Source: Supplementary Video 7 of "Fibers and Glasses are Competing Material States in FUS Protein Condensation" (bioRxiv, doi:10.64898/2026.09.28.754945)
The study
The authors form condensates (dense protein droplets) from purified FUS protein in vitro, with no cells. They add fragmented preformed FUS fibers, called seeds, to start fiber growth, and study how fibers and condensates affect each other.

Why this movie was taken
FUS condensates start liquid-like and age over time towards a glassy state. Samples were left for 1, 24 or 48 h before seeds were added (Videos 5 to 7). This one is the 48 h sample. Left panel: FUS-mGFP (green), the labelled protein. Middle: proteostat (white), a dye that fluoresces in cross-beta structures, used to mark amyloid fibers, including seeds. Right: both merged. Confocal fluorescence; the matching figure shows maximum intensity projections, but the movie's own caption does not say. A volume was imaged every 20 min; the printed clock runs from 0 to 720 min. Whether 0 is exactly seed addition is not stated. Scale bar 10 µm.

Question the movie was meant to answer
After seeds are added to condensates aged for 48 h, what happens to the fibers and to the condensates over 12 hours?

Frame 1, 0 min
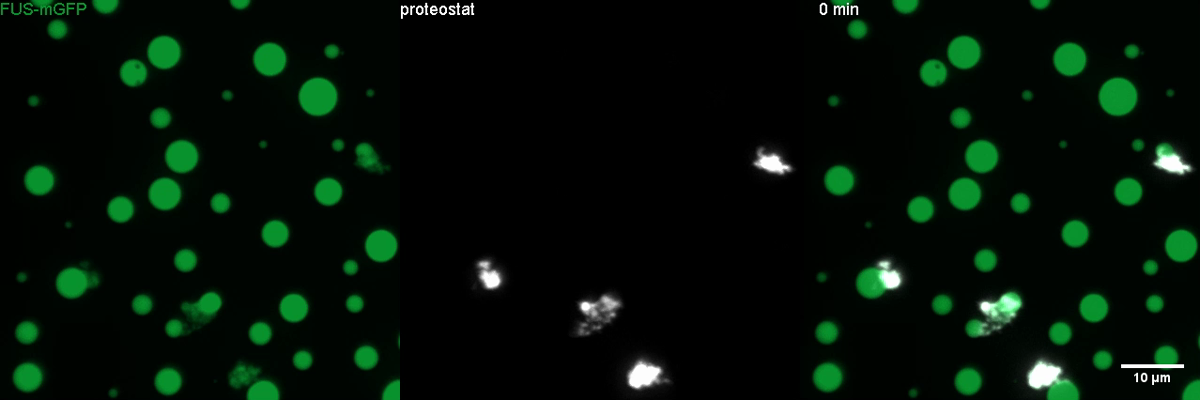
FUS is an RNA-binding protein whose disordered, prion-like region makes many weak, reversible contacts, so the purified protein separates into dense condensates surrounded by a dilute solution. Molecules normally exchange between the two phases. Amyloid fibers are a more stable state, in which FUS stacks into cross-beta structure and the fiber ends template the addition of further molecules. Seeds supply those ends and bypass slow nucleation. If growing fibers draw down dilute FUS, condensates should release protein and shrink, provided their molecules can still leave. The experiment tests whether 48 h of ageing hinders that transfer.

At the start, the two states are mostly separate. The condensates are round and, away from the seeds, lack detectable proteostat signal, so ageing has not visibly turned them into amyloid. They are evenly filled with FUS-mGFP except for one near the top left, which holds two dark pockets, probably FUS-poor solution trapped inside. Roundness does not show that they are still liquid, because a glassy drop can keep the shape it took earlier. Four irregular proteostat-positive clusters are probably clumped seeds. They carry faint, patchy FUS-mGFP, which suggests that FUS has already bound or begun adding to them, unless the seeds themselves were labelled. Several condensates touch clusters, and proteostat overlaps at least two of them; this could be fibers on their surfaces or, in a projection, fibers above or below.

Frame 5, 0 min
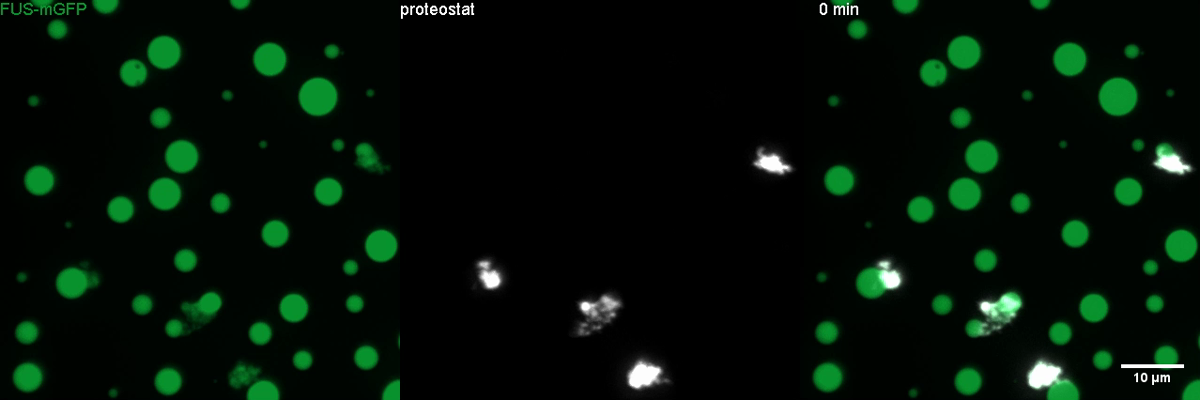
No experimental time passes here. The clock still reads 0 min, and the condensates and seed clusters are identical, so this is the same time point held on screen. The lack of change therefore says nothing about whether aged condensates can release FUS or whether the seeds are growing.

The overlap between proteostat and condensates is clearest at two places. It covers much of a condensate in the loose, patchy cluster and also crosses the edge of the larger condensate beside the compact cluster to its left. Seeds probably stick to condensate surfaces, where fiber ends would meet dense FUS directly as well as the dilute protein, although fibers lying above or below would look the same in a projection. These contacts, compared with condensates far from any seed, should help show whether FUS reaches fibers by direct contact or through solution.

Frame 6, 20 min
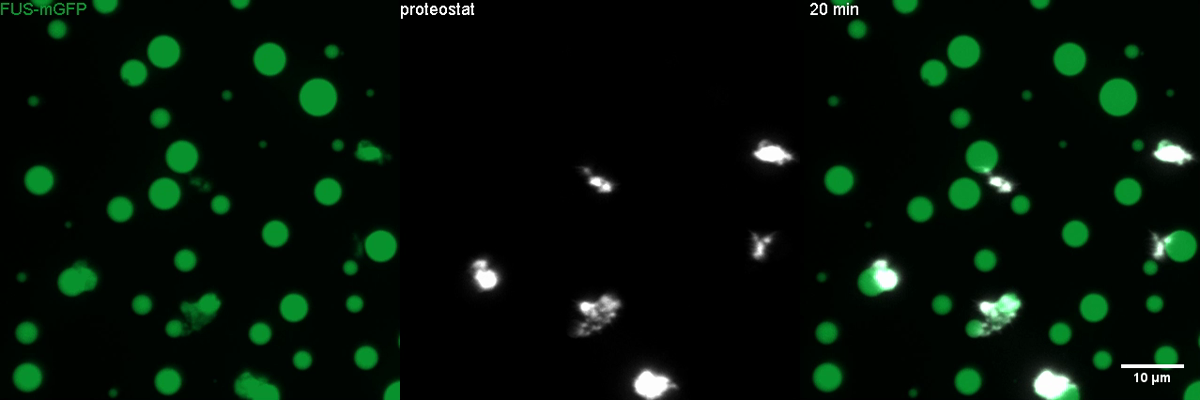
FUS is being recruited to the seeds, most clearly where they touch condensates. FUS-mGFP is now much stronger in the left, upper-right and bottom clusters, and the adjoining condensates have lost their clean round outlines and run into the proteostat-positive mass. Fibers are probably adding FUS taken directly from the dense phase, although condensate material wetting or being pulled over the clusters could look similar. This gain weakens the idea that labelled seeds alone explain the earlier FUS-mGFP.

Two more proteostat clusters have appeared, one between condensates near the center and one against the large condensate at the right. They probably settled or drifted in, since seeds were not detectable there before. Their FUS-mGFP is still faint, as expected if they have had less time to recruit it. Fine projections on the right one may be growing fibers, and proteostat marks both contact points.

Away from seeds, condensates show no clear loss of FUS yet. The one with two dark pockets now has only a small notch at its edge, so its dense phase is probably still flowing closed around them after 48 h.

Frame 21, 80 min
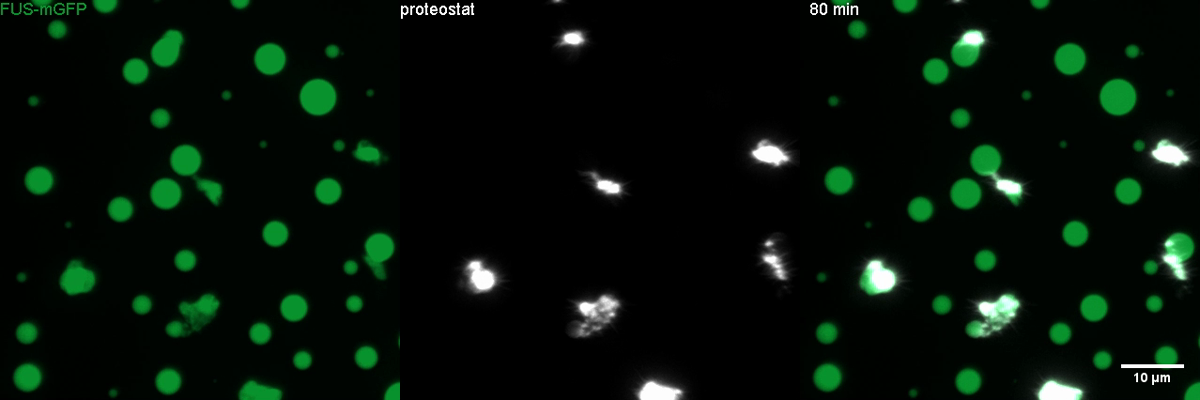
Fibers are now taking FUS from the condensates they touch, and growing outward as fine proteostat-positive spikes about 2 µm long from several clusters. The central cluster shows the uptake best. Between 40 and 60 min the small neighboring condensate left its place and joined the cluster as a rounded lobe; by 80 min that lobe had narrowed to a wedge and FUS-mGFP filled much of the once-faint cluster. The fibers probably caught and pulled it in, though drift followed by sticking could also explain the move. Its deformation within about 20 min means this 48 h material can still yield on contact, by flow or by conversion into fibers. The last notch in the pocketed condensate also closed by 40 min.

The right cluster swung beneath its condensate by 40 min. A faint proteostat arc now follows that condensate's far rim, so fibers are probably spreading over its surface. A cluster that arrived at the upper condensate by 60 min, probably from solution, now carries FUS-mGFP continuous with it.

Condensates without contact stay round but have lost about 5% of their diameter since 0 min, near fibers and far from them alike. They are therefore probably releasing FUS slowly into solution.

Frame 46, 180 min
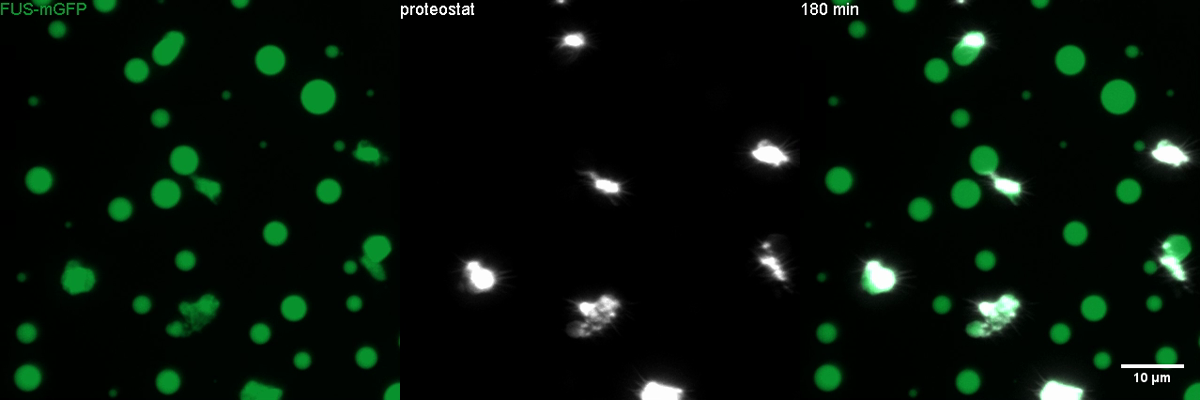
Fibers keep drawing on the condensates they touch, but more slowly than the earlier capture and deformation. The right-hand pair shows it best: from 80 to 180 min the condensate gradually shrinks and loses its round outline on the cluster side, while the cluster below fills with FUS-mGFP and its proteostat patches thicken into a denser bundle with fine spikes. The faint proteostat arc on the condensate's far rim lengthens, as expected if fibers are spreading over its surface. FUS is therefore probably moving from dense phase to fiber through the contact, though some of the shape change could be fibers pulling on the drop. The upper condensate and its cluster have smoothed into one elongated body, and the wedge at the central cluster has shrunk further.

Contact alone does not guarantee rapid consumption: a thin proteostat strand from the central cluster reaches the condensate above it, which stays round and loses only as much diameter as condensates touching nothing, perhaps because few growing ends meet it.

Those untouched condensates are now about 10% narrower than at 0 min. Fiber spread is meanwhile slowing, since the area marked by proteostat grows only about a tenth over this interval.

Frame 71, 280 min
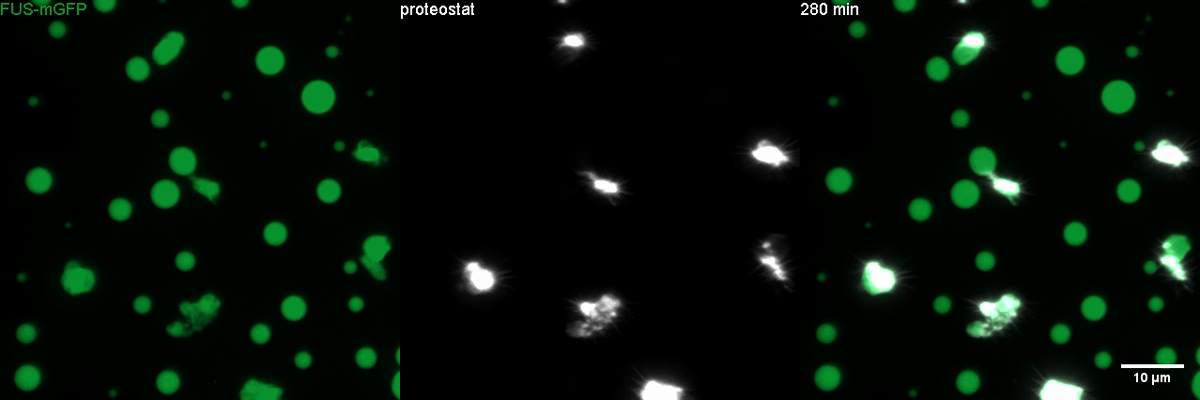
Fibers are now sheathing the right-hand condensate as well as consuming it from one side. Between 180 and 280 min its outline becomes more angular, with flat sides, sharp corners and a dent. The faint proteostat that already lay across it follows its far rim and brightens slightly, as a thin fiber layer on its surface would. A liquid drop would be rounded again by surface tension; these corners persist, so a fiber layer is probably holding the surface, or the material is too stiff to flow back as FUS is removed. Fibers lying over the drop could also produce the proteostat haze.

At the central cluster, the condensate touched by the proteostat strand is slightly less regular. It has lost about 13% of its diameter since 0 min, no more than condensates touching nothing, so the strand is not measurably draining it. The small condensate just beside the right-hand fibers shrinks at about the same pace too, so being close to fibers does not speed the loss. That points to slow release throughout the sample.

The clusters themselves barely spread now, and their spikes stay about 3 µm or shorter, perhaps because they have used up the dense FUS within reach.

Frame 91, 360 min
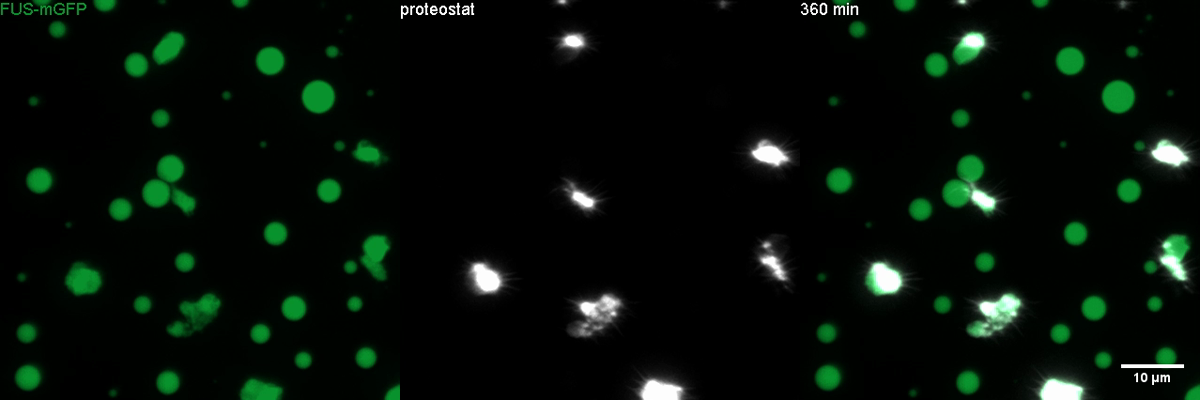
The central fiber cluster is bringing its tethered condensate up to a second one, giving its fibers a new contact with dense FUS. Little moves until 320 min; by 340 min the tethered condensate has swung toward its lower neighbor, and by 360 min the cluster has turned too. Fine proteostat streaks now fan into or across that neighbor. Existing spikes probably swept onto it and stuck, perhaps followed by growth into the dense phase; fibers lying over it could look the same.

The two condensates stay round and separated by a visible seam instead of merging. This does not show that they are too stiff to fuse: the gap is at most about half a micrometer, so they may not actually touch, and a fiber layer or a height difference could keep them apart.

The tethered condensate is round, and it has narrowed about as much as condensates that touch nothing. These are now about 15% narrower than at 0 min, still with no proteostat signal and no sign of a difference between those near fibers and those far away. The right-hand condensate stays angular.

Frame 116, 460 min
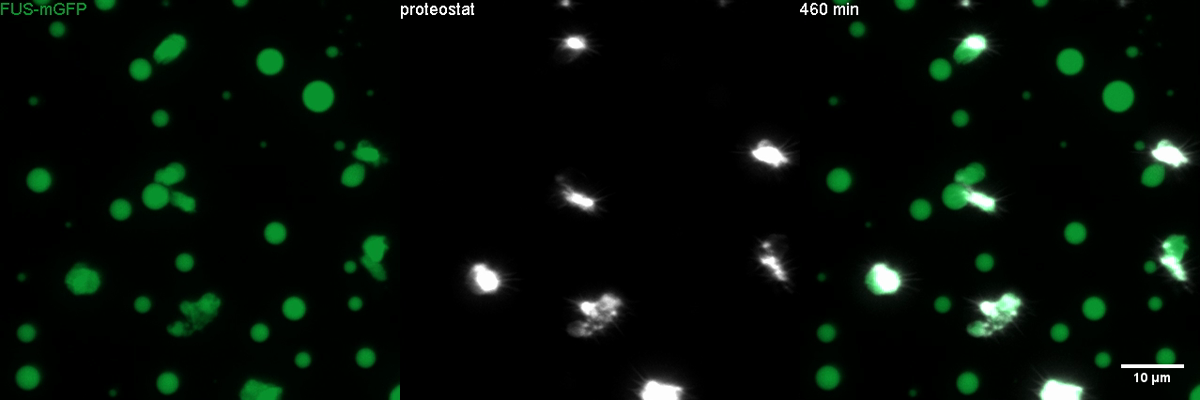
Fibers are now deforming or displacing whole condensates within about 20 min after long quiet periods. At the central cluster, the tethered condensate grows a small bulge beside its neighbor by 380 min, then between 400 and 420 min becomes an elongated, two-lobed body, with a dimmer round lobe behind a brighter one. Proteostat marks the tip of the brighter lobe from 420 min and strengthens by 460 min, so fibers have probably penetrated or coated it, drawing it out and perhaps converting its FUS. Two bodies partly overlapping in the projection could look similar. The lower neighbor stays mostly round despite the streaks across it.

The upper-right cluster gains a condensate that had been isolated. It stays round until 400 min, shows a slight bump at 420 min, and by 440 min has moved about 4 µm to lie beside the cluster, pointed like a lemon; by 460 min its tip is blunter. Fibers too thin to detect may have snagged and pulled it, though drift, or movement along a gradient of dilute FUS, followed by sticking is possible.

These changes show that the aged material can still yield, so the earlier corners need not mean rigidity. Untouched condensates keep shrinking steadily and are now about a fifth narrower than at 0 min.

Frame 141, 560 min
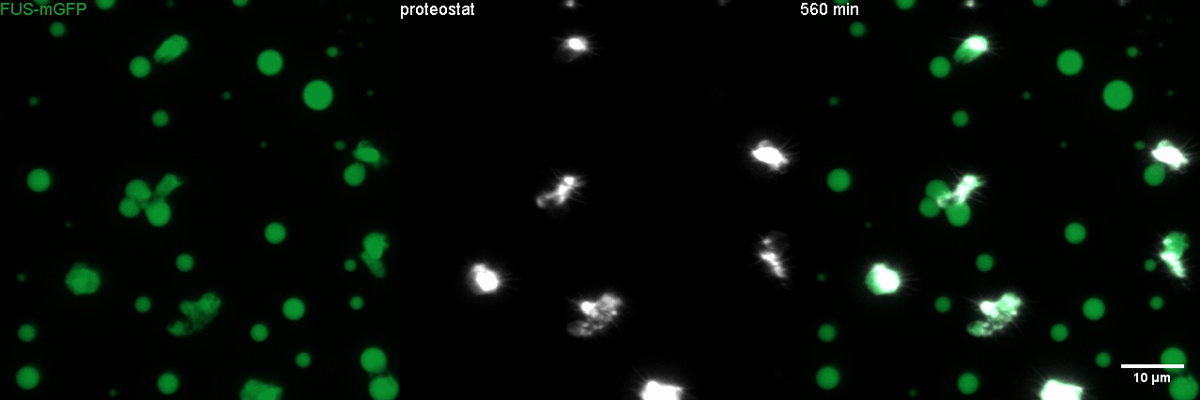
The central fiber cluster is gathering dense FUS around itself. The bulge beside the tethered condensate turns increasingly proteostat-positive, becoming a hooked lobe by 520 to 540 min, probably as fibers grow through or coat its FUS. The tethered condensate itself looks round again by 500 min, so either only the bulge was drawn out or two bodies had overlapped. Between 540 and 560 min the whole assembly pivots by roughly 70 degrees, carrying both attached condensates with it, so the fibers are a firm mechanical link. A third, previously isolated condensate now lies against the tethered one, all three round and visibly separate.

The upper condensate is turning into a fiber bundle: its free end, blunt before, has frayed into FUS-mGFP streaks separated by grooves since about 480 min, in line with the proteostat strands running through it. The lemon-shaped condensate at the upper-right cluster largely rounds up by 500 min, which suggests slow relaxation by surface tension, although turning could look similar. Contact has not made it shrink faster than its isolated peers.

At the lower right, two larger condensates with faint proteostat between them drift in from 480 min, and the small one there is no longer separate by 500 min, perhaps fused or displaced. Untouched condensates are about 23% narrower than at 0 min.

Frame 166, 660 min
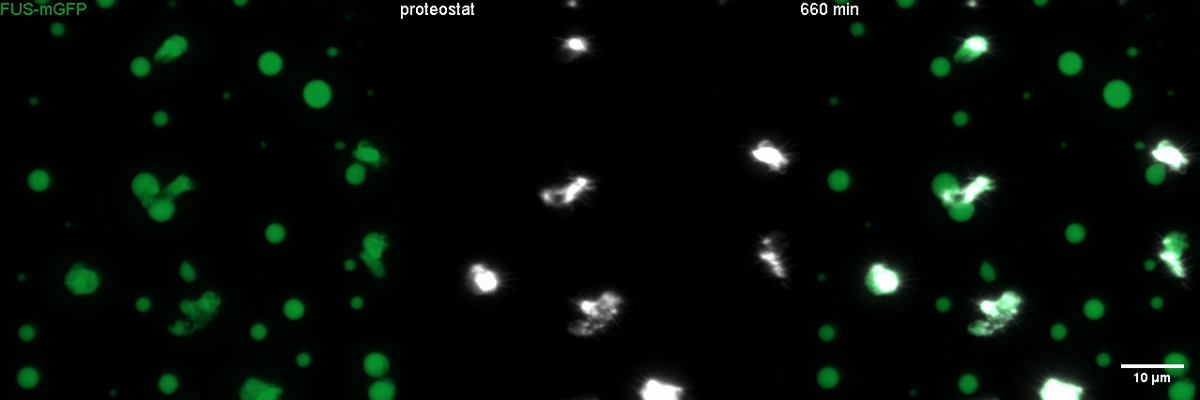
The condensates can still fuse after 48 h of ageing. Between 560 and 580 min the tethered condensate and its newly arrived neighbor become one slightly oval drop, which is round by 600 min. Its diameter is about what their combined volume predicts, so this is fusion rather than overlap. Surface tension therefore still drives flow within tens of minutes. The lower condensate stays separate, probably because the proteostat-positive lobe, now a thicker hook, sits between them and blocks contact.

A formerly isolated condensate above the loose, patchy cluster is now moving and deforming. It loses its roundness slightly by 620 min, has shifted about 1.6 µm toward the cluster by 660 min, and is teardrop-shaped, although it carries no detectable proteostat. Its point faces away from the cluster. Fibers tugging on its near side would be expected to draw the point toward them, so the tail more likely trails behind a moving drop that sticks to the surface or to an unseen fiber on its far side. A thin fiber pulling it, or a gradient of dilute FUS, could be driving the motion.

Other clusters barely spread. Untouched condensates are now more than a quarter narrower than at 0 min, so slow release of FUS continues alongside this fluidity.

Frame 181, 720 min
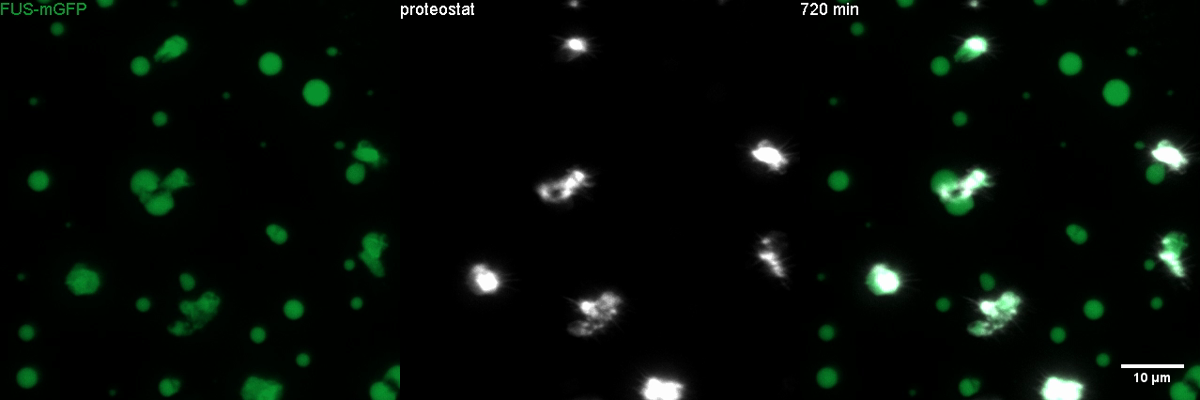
Condensates that had looked untouched are now being indented as well. One right of center is notched by 680 min and two-lobed by 700 to 720 min, and one near the bottom edge keeps a notch from 680 min on. Neither shows clear proteostat signal, and neither gains area, so a second body adding itself to them is unlikely. The fused drop rounded up within about 20 min, so notches that last 40 min suggest something is indenting or holding these drops. Fibers too thin to detect are a reasonable guess, although uneven stiffness is possible.

The teardrop condensate moves another 1.5 µm toward the loose cluster by 680 min, its point still trailing, then stops about 1 µm short and becomes blunter, consistent with relaxation once the motion ends.

The central assembly turns at 700 min and returns by 720 min with its two condensates still attached and separate. Such reversible tumbling means some of its earlier shape changes may have been changes of view.

After 12 h, fibers have consumed or deformed condensates locally: the right-hand one is dim, crumpled and streaked, and the upper one is a frayed bundle. Isolated condensates persist but are about 31% narrower than at 0 min, equivalent to roughly two thirds of their volume if they stayed spherical.

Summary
FUS moves between dense droplets, dilute solution and amyloid fibers, whose ends template further growth. At 0 min, condensates are round and lack detectable proteostat, apart from those touching seed clusters. By 20 min, clusters have gained FUS-mGFP and adjoining condensates are deforming. By 80 min, proteostat-positive spikes about 2 µm long radiate from clusters, a small condensate has been captured and deformed, and faint proteostat runs along the rim of the right-hand one. Fiber spread then nearly stops: spikes stay at about 3 µm or less, and the area marked by proteostat is flat after about 200 min. Contacted condensates keep changing, becoming angular, frayed into streaks from 480 min, or crumpled by 720 min. From 340 min the central fibers swing and link condensates. Two fuse at 560 to 580 min, and several distant ones move or become notched by 720 min.

Meanwhile untouched condensates shrink steadily from the start. Twenty that could be followed are about 5% narrower at 80 min, 15% at 360 min and 31% at 720 min, roughly two thirds of their volume. Distance to fibers makes little difference. Dilute FUS, probably drawn down by the fibers, is therefore likely being replenished from them.

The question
Fibers grow briefly, accumulate FUS and consume or deform condensates they touch, while distant condensates shrink slowly but mostly persist through 12 h. The 0, 20 and 80 min frames show rapid local transfer; comparing 0, 360 and 720 min shows the slow shrinkage. Forty-eight hours of ageing therefore blocks neither contact-driven conversion nor, probably, release through solution. Both look weaker than in younger samples: in the 1 h and 24 h videos fibers grow to well over 10 µm, and 24 h condensates starting 3 to 6 µm wide lose about 36 to 52% of their diameter in a similar time.

The answer is partial. Without an unseeded 48 h control the distant shrinkage cannot be assigned to fibers. Its near-equal fraction across sizes would also fit contraction of the dense phase, although smaller condensates dim rather than brighten. Edges stay about equally sharp, so focus drift is unlikely to explain it. Seed number, condensate size and crowding differ between the age samples. Saturated proteostat signal hides growth inside clusters.

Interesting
1. Condensates move toward fibers: one is captured by 60 min, another jumps about 4 µm to the upper-right cluster by 440 min, and one moves about 3 µm toward the loose cluster by 680 min with its point trailing. Fibers may act as sticky tethers, or a gradient of dilute FUS may drive the drops, as theory predicts for liquid condensates (PMC11223496). The motion is certain, its cause is not. Tracking beside non-adhesive beads, and optical tweezers, could separate these.

2. Condensates fuse and round within about 40 min (560 to 600 min), and pockets in one close by 40 min, yet fiber-contacted ones stay angular. Faint proteostat along the right-hand condensate's rim suggests a stiff fiber shell around material that still flows. Fusion is fairly certain, the shell is a guess. Photobleaching recovery at the core and rim, with super-resolution fiber imaging, could test this.

3. Some condensates become notched or two-lobed without clear proteostat (680 to 720 min). In Video 3, small condensates near a seed cluster also become notched or crescent-shaped as FUS-mGFP fibers grow around them. Thin fibers or uneven ageing could explain it. The shapes are clear, the cause is not. Electron microscopy of the same condensates and unseeded 48 h controls could distinguish these.

